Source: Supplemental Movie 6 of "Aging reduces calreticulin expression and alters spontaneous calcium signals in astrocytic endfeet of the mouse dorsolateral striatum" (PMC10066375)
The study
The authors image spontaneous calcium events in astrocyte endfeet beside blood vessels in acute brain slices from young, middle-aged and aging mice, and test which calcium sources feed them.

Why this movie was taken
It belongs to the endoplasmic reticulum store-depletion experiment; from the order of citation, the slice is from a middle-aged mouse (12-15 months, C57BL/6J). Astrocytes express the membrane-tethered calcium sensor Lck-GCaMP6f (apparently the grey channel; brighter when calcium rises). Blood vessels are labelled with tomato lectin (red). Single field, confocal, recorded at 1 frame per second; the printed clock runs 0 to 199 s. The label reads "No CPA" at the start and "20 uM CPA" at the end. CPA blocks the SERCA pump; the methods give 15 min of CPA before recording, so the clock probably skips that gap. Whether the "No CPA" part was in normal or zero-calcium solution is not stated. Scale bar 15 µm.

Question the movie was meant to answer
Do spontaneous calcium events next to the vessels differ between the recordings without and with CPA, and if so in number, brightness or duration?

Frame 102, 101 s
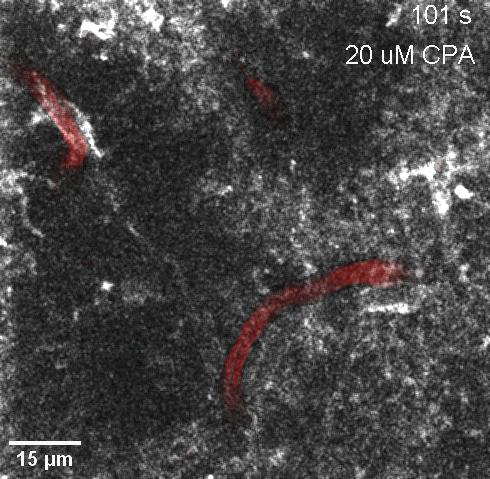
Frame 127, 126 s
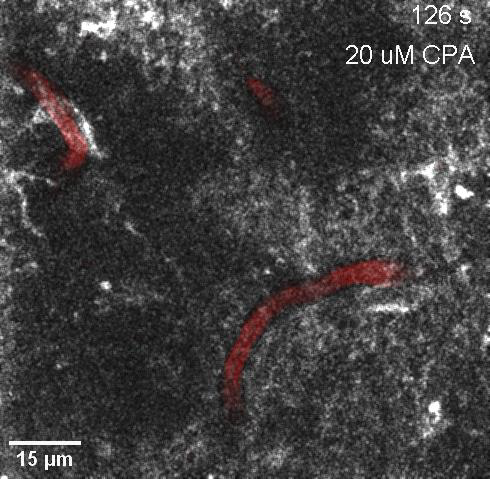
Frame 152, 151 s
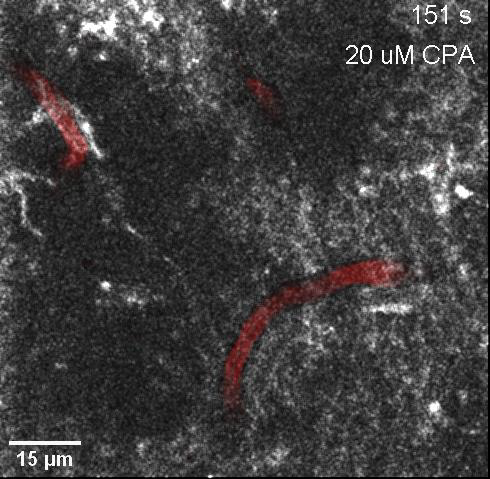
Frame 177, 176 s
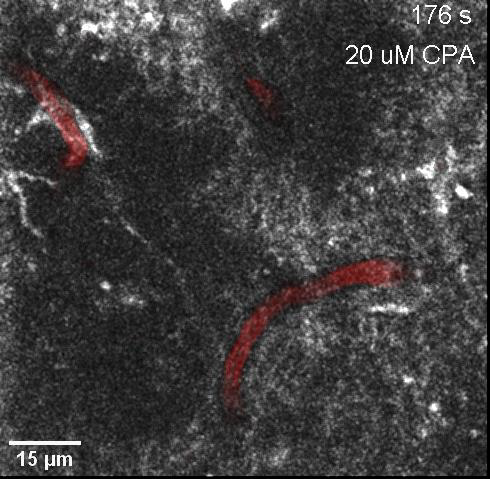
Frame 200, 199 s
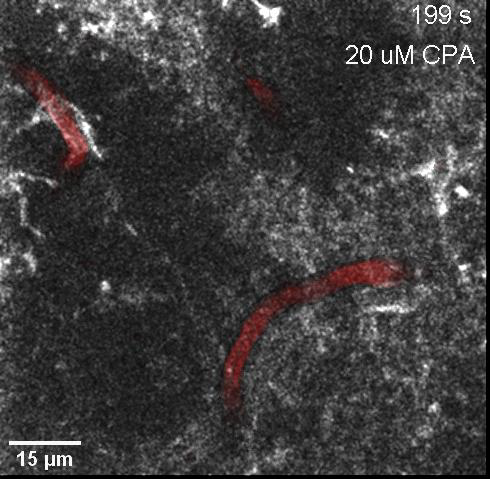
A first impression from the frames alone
Branch signals persist in CPA but no longer ignite the cell. Seen: without CPA, three branch brightenings each lead within about 2-4 s to soma filling and a signal toward the capillary. In CPA the branch is bright at 101 s, near 120 s, around 130-141 s and around 159-168 s, yet the soma never fills. Established: CPA blocks SERCA and empties the endoplasmic reticulum. Inference: the trigger (perhaps membrane entry) can be separated from the store-dependent amplifier, making the branch-soma junction the failure point. Weaker branch signals after rundown would look similar.

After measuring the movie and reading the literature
Branch calcium flickers survive, but cell body stays quiet
In one astrocyte, after a drug that empties the internal calcium store, a branch still flickers but the cell body no longer lights up; most of the surviving flickers are somewhat smaller than those that used to precede whole-cell signals, so the movie cannot show that signals of full size now fail at the branch-to-body junction.

What cannot be tested here comes first: there is no vehicle slice, washout or entry blocker, and no pre-CPA branch event of the size seen in CPA. The cause is therefore inferred, from one cell.

Before CPA this astrocyte repeats a sequence. Its left branch brightens, the soma fills 2-5 s later, then the downstream process and vessel tip light up: 3 of 3 large branch events. In CPA the branch still signals in the same place, at frames 114, 120-123, 130-146 and 162-169, and 0 of 4 of these fill the soma. The three larger ones give +0.8 counts in the soma against about +75 before. The observation stands.

Two display problems matter. The grey image jumps about 6 µm at frame 102 while the red vessel is a still picture left in its old place. The recording also restarts with a fade in all regions, so the branch signal "at 101 s" has no visible onset and an uncertain size.

The interpretation holds only in part. It needs triggers of normal size that fail at the branch-soma junction. At >30 counts, 4 of 4 fully seen CPA events are smaller (15-28 µm2) than the branch one frame before soma rise (32-47 µm2), and little signal reaches even the proximal branch (+3 against +80 to +95). This suggests that growth fails inside the branch. Measurements against this reading: at >20 counts the two largest CPA events (38.6, 40.1 µm2) nearly match the smallest pre-CPA value (41.1); at >60 counts one (11.9) slightly exceeds one value at soma rise (11.5); frame 102 is full-sized without soma filling; and the proximal response, though small, is detectable (p=0.007). A right-hand arm also precedes the soma and lies largely out of view in CPA, so the left branch is not proven to be the trigger.

Elsewhere, events >=50 µm2 fall 8->0, 15->0 and 10->1 in the main, young and aging CPA movies, but persist in three zero-calcium movies (10->5, 4->4, 11->8), although total activity fell there too. No other movie offered a branch-soma pair.

My reading, about 55%, is that store release enlarges local branch signals into cell-wide ones and CPA removes that step. The paper plots fewer, smaller, shorter endfoot events in CPA, not branch and soma. The principle is known: without IP3R2, domain signals persist below a spatial threshold and somas do not respond (PMC11649242). What is left is one before-and-after pharmacological example.

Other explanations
1. Trigger of normal size failing at the branch-soma junction (first reader's reading), about 15%. For: local peaks only 7-36% below pre-CPA values; size gap nearly closes at >20 counts; frame 102 is full-sized; the signal stops about 9-11 µm along the traced path, before the soma. Against: 4 of 4 fully seen events smaller at >30 counts; little signal even in the proximal branch (+3 against +80 to +95).

2. Rundown, light or time rather than CPA, about 25%. For: no vehicle control; the gap is at least 15 min; no pre-CPA event lies between 5 and 32 µm2, so a 28 µm2 event might have failed without CPA too. Against: large events persist in 3 of 3 zero-calcium movies, but their time gap is unknown and their activity also fell.

3. Focus or registration hides the soma signal, about 5%. For: partial focus or tilt change. Against: soma still visible, local match 0.95.

4. Another arm is the trigger (not exclusive of the above, about 20%). For: the right-hand arm also rises before the soma (frame 77-78 against 80; upper right frame 18 against 22), and it lies largely out of view after the 20 px shift. Against: the left branch is slightly earlier; order is not cause.

First reader's refutation test, CPA events weaker than sub-threshold events before CPA: not met, 4 of 4 are larger than the single small one (5.1 µm2), but one event is too few to decide. Vehicle test: not available.

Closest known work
Nearest: PMC11649242 (opened in passages; Lines 2024). Calcium starts in arbor domains and fills the soma only above about 23% of domains active. In Itpr2-/- mice domain responses persist but stay below that threshold (14.5% against 34.5%), and somas do not respond. Same: local signals survive without store release, occupy less area, soma silent. Differs: knockout, evoked, cortex in vivo, 112 cells. It cites Srinivasan 2015 and Agarwal 2017 (not opened) for lost soma and preserved domain signals.
PMC11089000 (opened in passages; Rupprecht 2024): spread from processes to soma, some events fading before the soma; suggests dependence on internal stores. No CPA result seen in the passages read.
PMC8533159 (opened in passages): review of membrane entry in microdomains; cites Rungta 2016 (not opened).
PMC5330534 (search listing only): model of separate process and soma pathways.
Left as new: only that the same branch was followed before and after SERCA block, spontaneous, in one presumably middle-aged striatal cell beside a vessel.

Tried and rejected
Clipping as the reason branch peaks look alike: unlikely, roughly 5-12% of responding branch pixels clipped at the peaks in CPA. CPA branch events as noise or another structure: rejected, same place and correlated maps for the larger ones. Soma signal lost through bad registration: unlikely after realignment. Soma at 162 in frame 102 as the tail of a whole-cell event: not accepted, since all regions fade together, but not excluded. Hidden soma response in CPA: not detected in the three larger events; frame 114 was not in that test. Corrected from my first version: the size shortfall does not hold at every cut-off. CPA baselines in checks included the fading start, which distorts offsets; a check omits it for branch area. A check used a wrong splice point for the zero-calcium movie; replaced by a check.

